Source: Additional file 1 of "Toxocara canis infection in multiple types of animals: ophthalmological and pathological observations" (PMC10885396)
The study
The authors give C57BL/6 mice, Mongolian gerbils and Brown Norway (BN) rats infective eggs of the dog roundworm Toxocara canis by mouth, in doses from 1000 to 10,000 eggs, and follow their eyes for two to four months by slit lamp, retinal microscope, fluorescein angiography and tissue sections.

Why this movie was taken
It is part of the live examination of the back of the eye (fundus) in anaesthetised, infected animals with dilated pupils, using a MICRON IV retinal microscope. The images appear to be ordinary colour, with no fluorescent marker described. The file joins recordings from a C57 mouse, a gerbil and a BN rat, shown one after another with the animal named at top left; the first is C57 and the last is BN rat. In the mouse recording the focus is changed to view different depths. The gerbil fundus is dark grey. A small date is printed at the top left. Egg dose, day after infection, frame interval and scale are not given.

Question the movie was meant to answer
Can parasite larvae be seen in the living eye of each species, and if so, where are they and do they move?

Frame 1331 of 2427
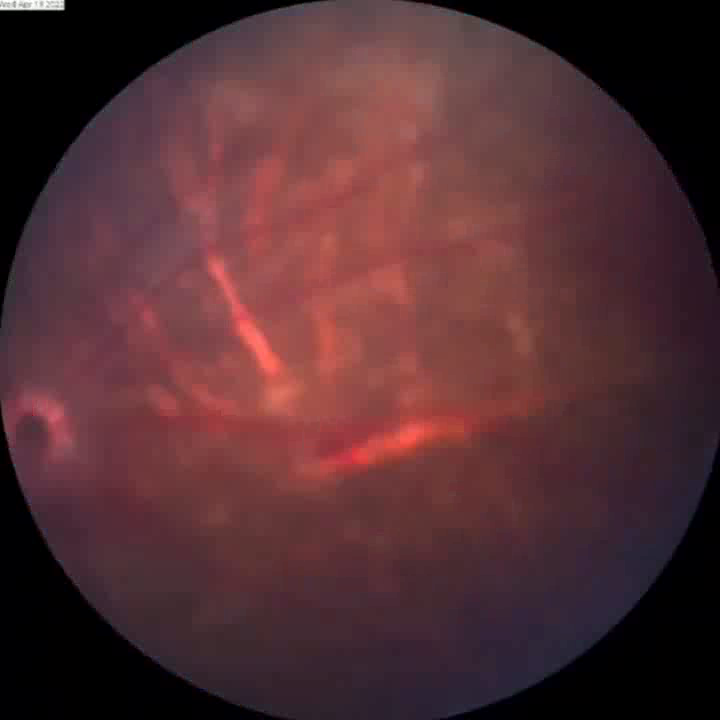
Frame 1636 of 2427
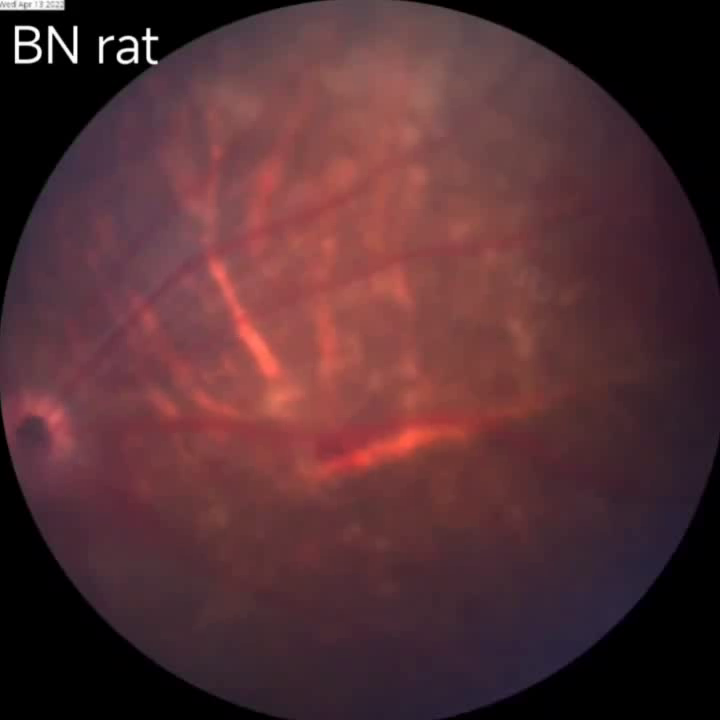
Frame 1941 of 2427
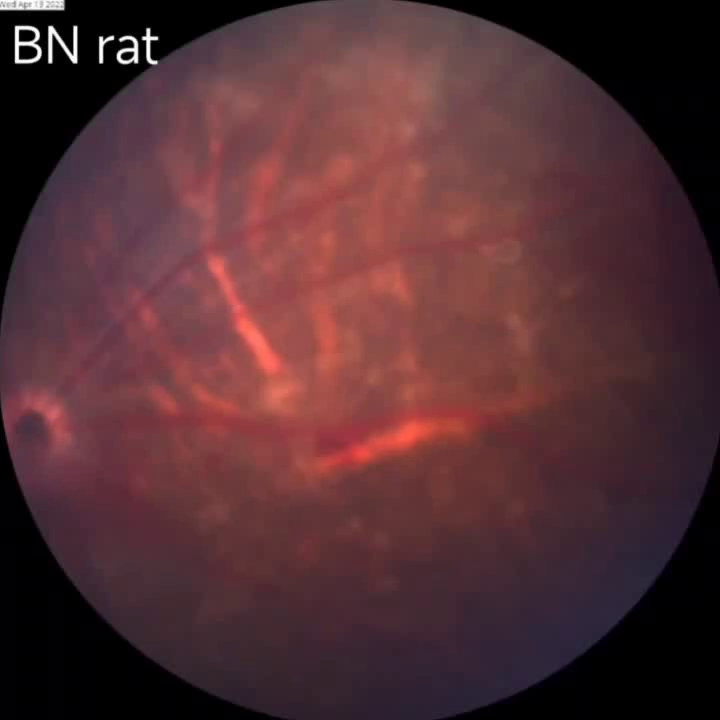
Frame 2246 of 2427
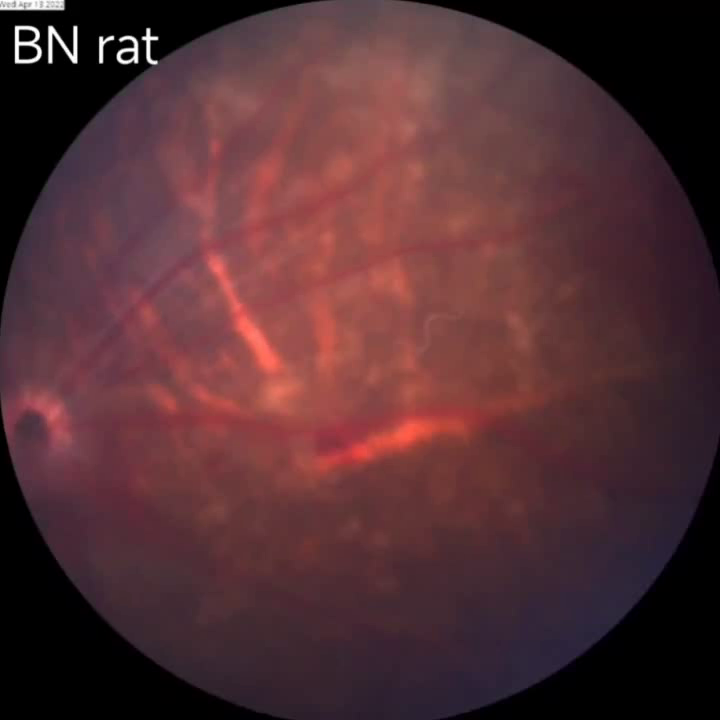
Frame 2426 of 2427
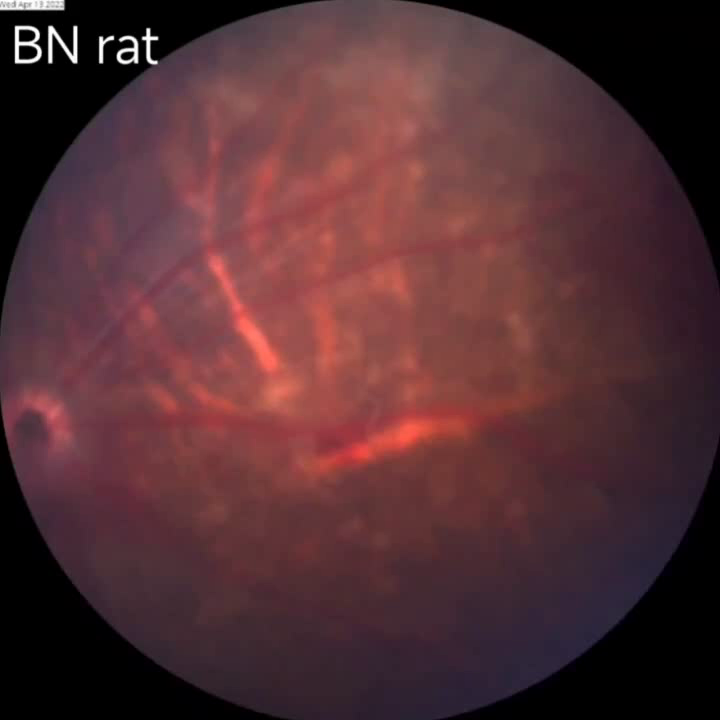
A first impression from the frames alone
The rat larva slides through bends that stay fixed in the tissue, and backs along its own path. Seen: the pale body crosses the vessel and folds up by 1636. It returns through similar bends by 1941, then extends toward the lower vessel while vessels and choroidal bands stay put. Known: nematodes move by passing bends along the body against something that resists sideways slip. Inference: the inner retina or its surface gives enough lateral grip for nearly slip-free crawling, or the worm follows a channel it has already opened. Reuse of the same bends on the way back is what makes a channel worth testing.

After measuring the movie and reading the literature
Eye worm crawls on rails, then backs up
In one recording of one rat, a roundworm larva in the living eye crawls so that its body follows the bends set by its leading end, and once it reverses along its own recent path for about half a body length before coiling up and leaving mostly by a new route.

What cannot be tested here comes first: the depth of the larva, the stiffness of what surrounds it, and whether any channel exists. The evidence is one larva in one rat.

A worm that swims slips; a worm that crawls against something firm passes each part of its body through the place its front end passed. The first reader saw the second, plus backing along its own path, perhaps in a channel.

The movement is real. The fundus is still to sub-pixel and the midlines stack on fixed bends. In 2 of 2 runs sideways deviation is small: 0.055 of advance on entry (interval 0.050-0.162) and 0.070 on exit (0.056-0.102), partly tracing noise. Shapes dragged rigidly by the same displacement would deviate about four times as much.

The reversal is one event, shorter than described. From about frame 1661 the former trailing end leads. In 4 of 4 traced frames to 1696 it lies within 0.33-0.56 px of an outward posture, over about half a body length. It then leaves that path, winds into a coil and emerges, as best I can follow, with the same end leading. Emerging, it briefly overlies the entry path (weak evidence), but from 1956 it takes a new route. Against a slip-free reading, the body shifts sideways more during the reversal: 0.115 over 9 pairs, then 0.178 over 6.

A channel is not needed. Path-following also occurs on ground the larva was not seen to use before, the retraced stretch does not show less slip, and a body-wide tunnel would not hold a coil. This is inference and does not exclude a channel. A supportive medium is enough.

Which medium is unsettled. The larva is not dimmed over the retinal vessel: it is brighter there in 13 of 13 and 16 of 23 frames, which favours a place in front of it. Fig. 3B, the same field, shows it hooked over the vessel and says vitreous; the video legend says retinal layer. I favour vitreous or its surface at about 60%. The mouse larva sweeps sideways more per advance, but barely advances, so it is no clean comparison; the gerbil larva could not be traced.

The paper reports movement but analyses no gait. The nearest mechanics are C. elegans on agar; the nearest host case is filarial larvae in mouse skin, which shuttle backward and forward and need matrix to propel themselves. What is left as new is a measured example in a living eye: a known behaviour in a new place. Focus-stepped or OCT imaging would decide where it happens.

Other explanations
1. A channel already opened guides the return (about 12%; untested). For: half a body length retraced to about 0.5 px. Against: path-following is also present in 2 of 2 runs on ground it was not seen to use before; slip in the retraced window is not smaller (0.115, 9 pairs, against 0.055 and 0.070), though with so few pairs, and an entry interval reaching 0.162, a real difference is not shown; it coils across itself.
2. Crawling between retinal layers (about 35%; compatible with low slip). For: video legend; histology (unstated species) has larvae in outer nuclear and photoreceptor layers. Against: no masking by the vessel.
3. Free swimming in liquid (under 5%). Against: rigid-drag control.
4. Drift, compression or subtraction artefact (under 3%). Against: sub-pixel vessels; larva visible without subtraction.
5. The head turns round in the fold rather than a true reversal (about 7%). Against: one end retracts as the other extends, continuously, 1661-1721.

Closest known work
Nearest in mechanics: PMC2430527 (opened at passages): C. elegans on agar crawls with very little slip, each segment following the one in front. Nearest in a living host: PMC6603047 (opened at passages): filarial larvae in mouse dermis make short backward and forward movements and cannot propel themselves in a void without matrix; no midline slip measure in the passages read. Left as new: the measure of path-following and of one retraced reversal for a Toxocara larva in a living eye, n = 1.
PMC10885396 (opened, source): same larva, movement only.
PMC4277086 (opened at passages): C. elegans gait on gel and at graded viscosity.
PMC9773548 (opened at passages): human Toxocara larva on the retinal surface, movement inferred from lesions.
PMC3127854 (opened at passages): slowly moving human subretinal nematode, no track seen; no gait.

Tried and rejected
Claim that slip is larger on the retraced stretch: withdrawn to 'not smaller' (9 pairs; intervals overlap). First retrace null used the union of outward midlines and lost significance at 1711-1721 (p about 0.10-0.18); the matched null against single midlines gives 0.03-0.05 there; neither is independent evidence. Rigid drag was beaten in only 79% of reversal pairs. Distance of the body to the leading tip's trail was 3.5 px mean, 7.6 px p95: worse than the pairwise measure; tips are cut short and the trail is sparse, so it is unusable rather than supporting. Brightness polarity: near symmetric, no call. First vessel threshold selected no points; redone. Second rat larva: none seen in the variance map. Coil frames were left out because midlines cannot be traced.

